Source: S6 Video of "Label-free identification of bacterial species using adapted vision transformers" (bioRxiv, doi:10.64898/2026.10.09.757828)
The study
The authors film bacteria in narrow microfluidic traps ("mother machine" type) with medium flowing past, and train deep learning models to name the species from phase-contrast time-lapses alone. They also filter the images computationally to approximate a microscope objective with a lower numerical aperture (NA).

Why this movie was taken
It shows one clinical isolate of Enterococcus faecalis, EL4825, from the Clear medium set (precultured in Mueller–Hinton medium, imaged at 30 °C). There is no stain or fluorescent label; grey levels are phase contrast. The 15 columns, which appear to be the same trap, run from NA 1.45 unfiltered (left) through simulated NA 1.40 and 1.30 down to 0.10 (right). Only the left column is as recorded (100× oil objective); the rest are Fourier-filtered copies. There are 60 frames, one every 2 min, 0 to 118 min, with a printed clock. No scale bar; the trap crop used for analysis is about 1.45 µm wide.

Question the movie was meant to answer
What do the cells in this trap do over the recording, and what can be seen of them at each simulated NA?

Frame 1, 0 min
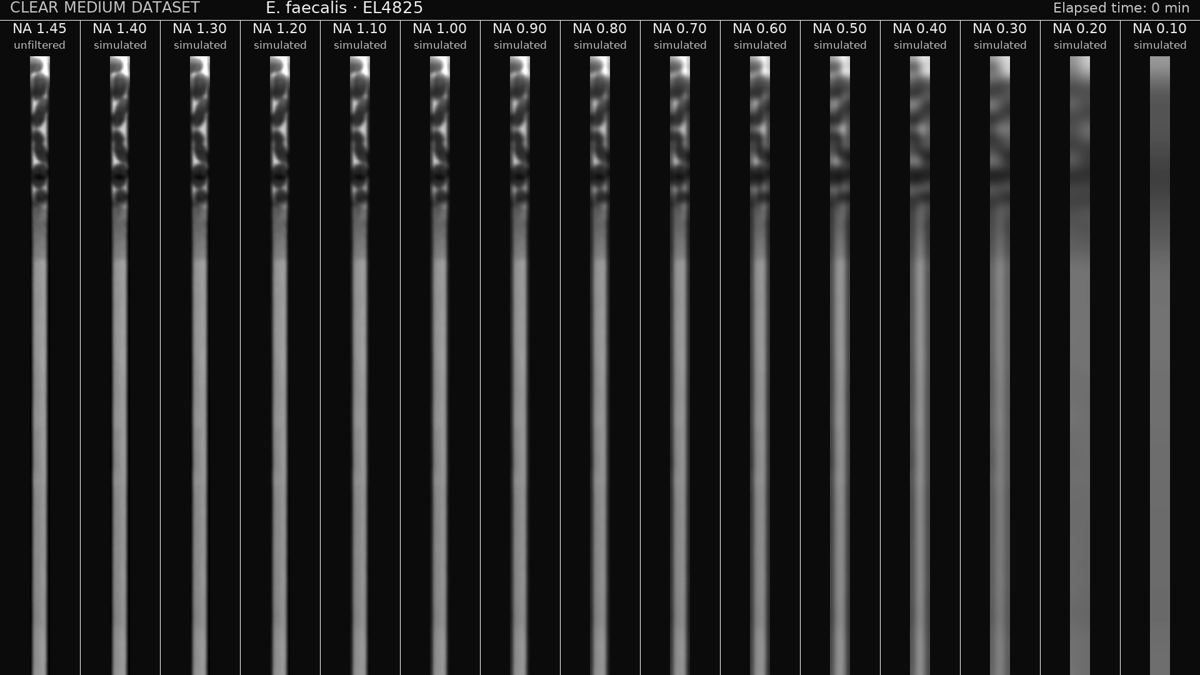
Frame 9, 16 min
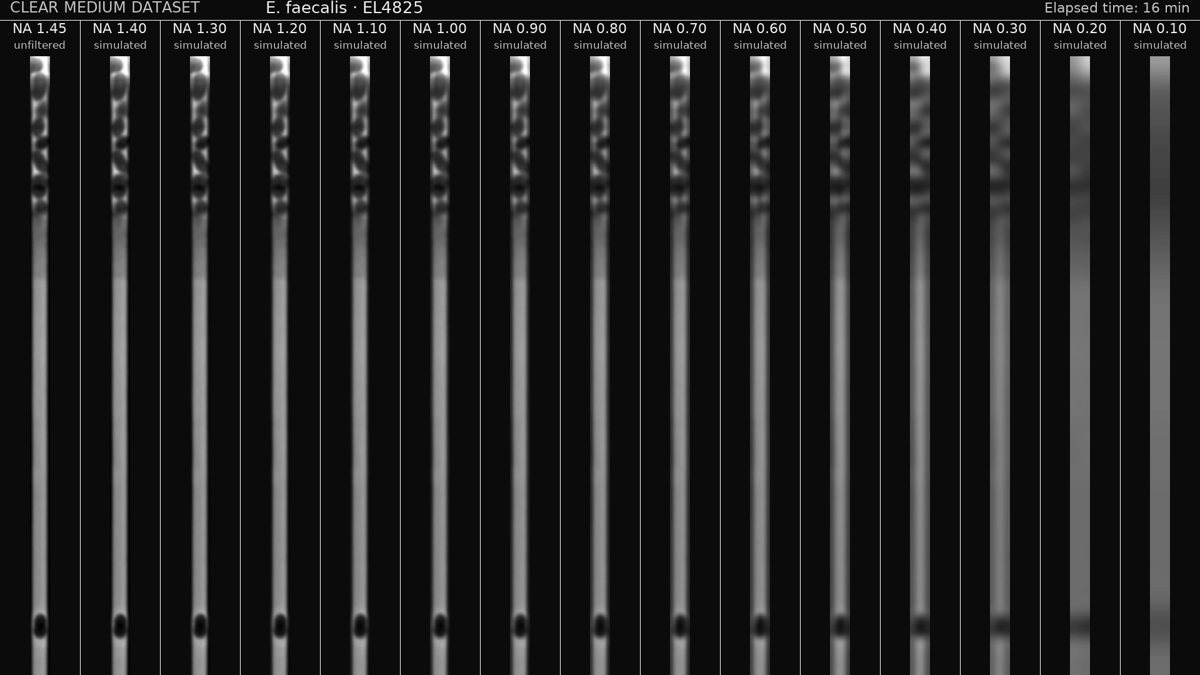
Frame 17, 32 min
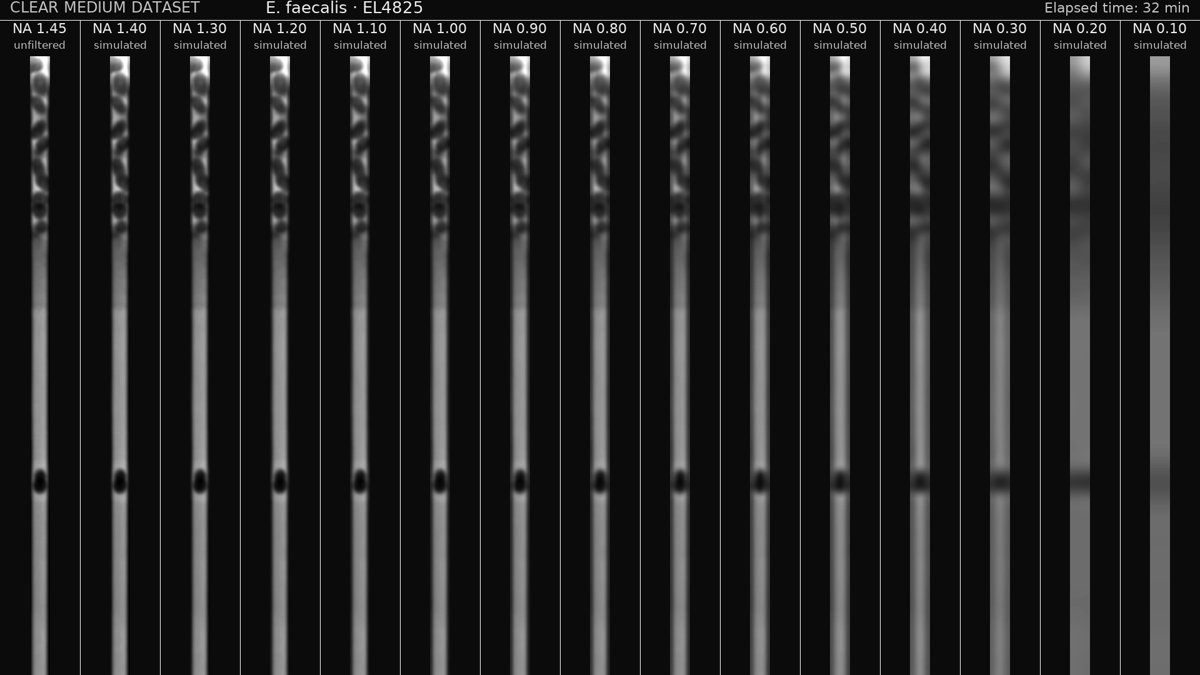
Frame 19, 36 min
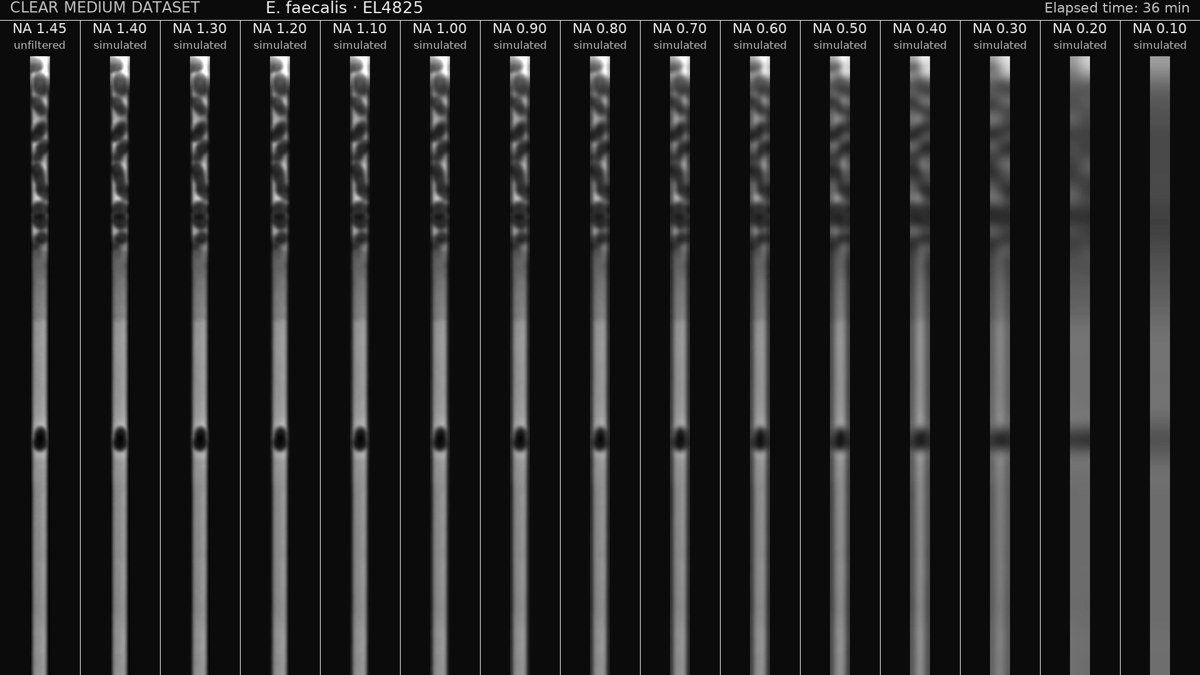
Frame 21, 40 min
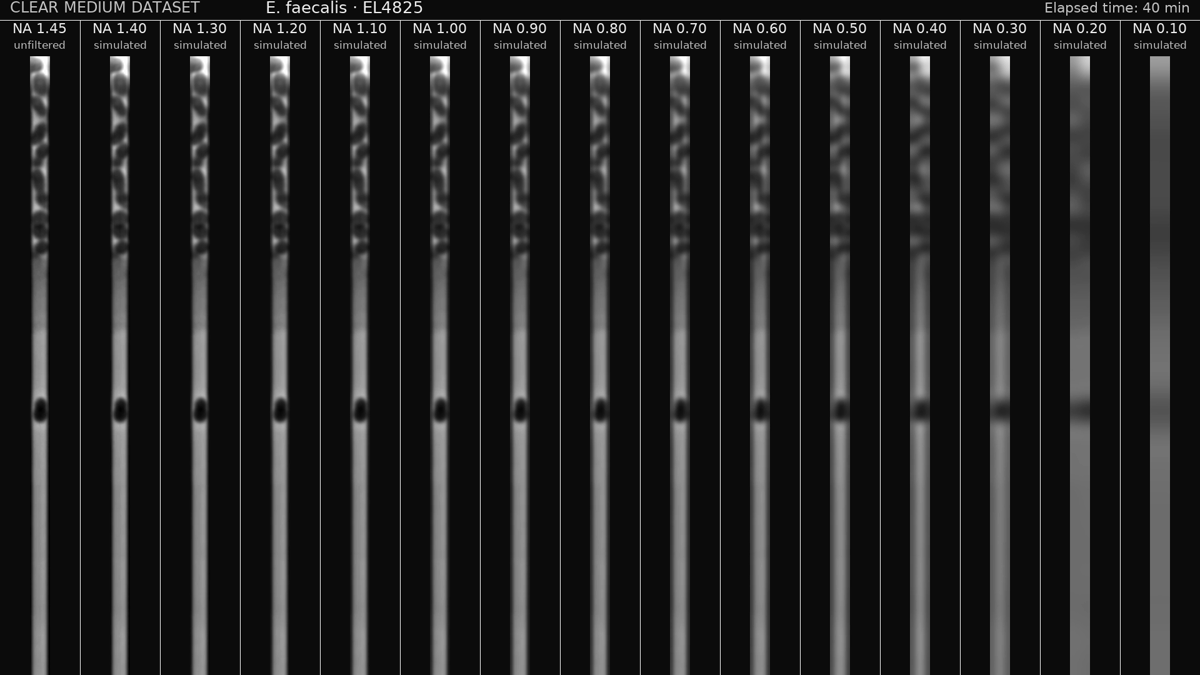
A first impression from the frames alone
A pale, trap-filling zone with a sharp front travels ahead of the growing enterococci. Seen: the medium ahead of the group is darker than open medium from the first frame and ends in an abrupt step several cell lengths out. The step moves outward as the residents grow. By the earlier notes, the zone lengthens by about a third up to 32-36 min, holds that length until it meets the lone cell near 50 min, then shrinks only slightly. No separate cells are visible in it. Known: a phase halo stays at a fixed short distance from a cell edge and fades; it should not end in a remote sharp step, change length or hold another cell at a distance. Inference: this may be a coherent low-contrast body or plug, such as a lysed-cell ghost, a wall-deficient (L-form-like) cell filling the trap, secreted polysaccharide or DNA gel, or trapped fluid of different refractive index. Early lengthening would suit material being released or a body that grows and then stops. It matters because it seems to carry force and could be scored as species texture by a classifier.

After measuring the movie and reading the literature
Grey plug builds up ahead of trapped bacteria
A faint, trap-filling layer with a sharp outer edge thickens in front of the bacteria and moves with them; the paper's own figures show the same layer thickening in front of non-growing cells and in a trap the authors call empty, so it is most simply material filtered out of the flowing fluid rather than something the growing bacteria must make.

What cannot be tested comes first: no tracer, stain or flow record exists, so what the zone is made of, and whether it bears force, stay open.

The zone itself is real. From the first frame, the medium beyond the outermost enterococcus is darker than open medium and ends in an abrupt step of 21-31 grey levels in all 26 frames to 50 min, against a noise of 0.8. The front slides over fixed trap texture. The zone lengthens from 56 to 75 px in 30 min, about 4.1 to 5.5 µm, then holds. A lone cell drifts in at about 0.7 µm/min, halts at 44 min before visible contact, meets the front near 52 min, and then travels outward with the residents, the spacing shrinking only from 84 to 72 px.

The first reader proposed a coherent body or gel, perhaps of bacterial origin. "Coherent" fits; bacterial origin does not need to be invoked. In this trap, darkness is added mainly at the outer side, and extrusion from the cells is the worst of three models in three of three traps, though stretch slightly beats front-addition in one. Two supplementary figures are more telling. In S30 Fig the enterococci do not grow, yet the zone roughly triples in length; a speck that appears at the front in frame 15 stays nearly in place and is buried as the front moves beyond it. In S31 Fig a trap the authors describe as apparently empty shows the same sharp-fronted zone thickening beneath a motionless cluster of particles. The first reader named the same step in a cell-free trap as a refutation; this is close to that, although unseen cells cannot be excluded.

Across the 60-trap movie a detector finds a moving step in 5 of 8 E. faecalis traps, three of them clear, and in some S. aureus, E. cloacae and Blood traps; it finds 0 of 8 in clear-medium K. pneumoniae and a doubtful 1 of 8 in E. coli. Some growing enterococci have no zone. Species and chip are confounded.

These traps pass medium through a constriction, and a study using the same chip design reports that caught debris raises trap resistance. Model soft filter cakes likewise thicken and pack most near the retaining face. Retained material is therefore the best explanation, about 85%; this is inference, not a chemical identification. The paper shows the zone in Fig 1d, S30 and S31 without comment. What remains new is a clear view of the layer growing at its outer face and riding ahead of growing cells. It may also give a classifier an irrelevant background cue, which was not tested.

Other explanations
1) Matrix secreted or released by the residents, about 8% as main cause. For: common in E. faecalis traps. Against: zone without visible growth (S30 Fig) and in a trap with no recognisable bacteria (S31 Fig); outer-face growth; growing traps without it. A minor contribution is not excluded, nor is bacterial debris carried in from upstream.
2) Lysed ghost or wall-deficient cell, about 2%. Against: graded interior, steady thickening, buried speck, repetition.
3) Optical halo or shade-off, about 1%. Against: 56-76 px away, changes length, grows beside motionless objects.
4) Trapped fluid of other refractive index, about 2%. Against: miscible fluid should mix over a few µm in minutes (established knowledge); a gas interface should give far stronger contrast.
5) Wall or roof deformation, about 1%. Against: sharp transverse step that buries a speck.
6) Registration or background artefact, about 1%. Against: moves over static texture.

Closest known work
NEAREST OPENED: PMC12375708 (keyword passages). Same chip design, described as cross-flow filtration into filter traps with 300 nm constrictions; trapped cells and blood-cell debris raise fluidic resistance and cut flow. Left as new: a visible sharp-edged layer in clear medium, growing at its outer face and carried ahead of growing cells; not in the passages read.
PMC8213765 (opened, passages): soft-colloid filter cakes in microfluidic filters thicken steadily and compress most near the membrane. Same: growth and densest inner side. Differs: microgels, no cells.
PMC12416834 (opened, passages): earlier seven-species study with such traps; no zone in the passages read.
PMC7674421 (abstract only): uniform microgel cake build-up.
PMC9648955 (abstract only): extracellular DNA in E. faecalis biofilm; a lead for the rival, not a test.

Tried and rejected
AGAINST MY READING: E. coli is not a perfect negative; the detector passes 1 of 8 (index 24, near its 22-px limit; a smudge beside the cells in the kymograph), so my earlier 0 of 8 holds only by eye. K. pneumoniae zones seen by eye (S1 indices 30-33) have dark-line boundaries and fail the detector (0 of 8), so they may be a different feature. Stretch beats front-addition in S1 index 40. No slowing of the lone cell. The lone cell halts before visible contact, unexplained. S28 Fig specks move outward without matching cell growth, so transport is not always inward.
REJECTED: halo (distance, length change), seam or static texture, repeated frames, extrusion at cells (worst fit in 3 of 3 traps).
LIMITS: S6 front positions after 52 min are unreliable and unused; integrated darkness after 52 min is confounded by changing background; S30 and S31 lengths were read by eye from montages. S31 is only apparently empty: particles are present and undetected cells cannot be ruled out.

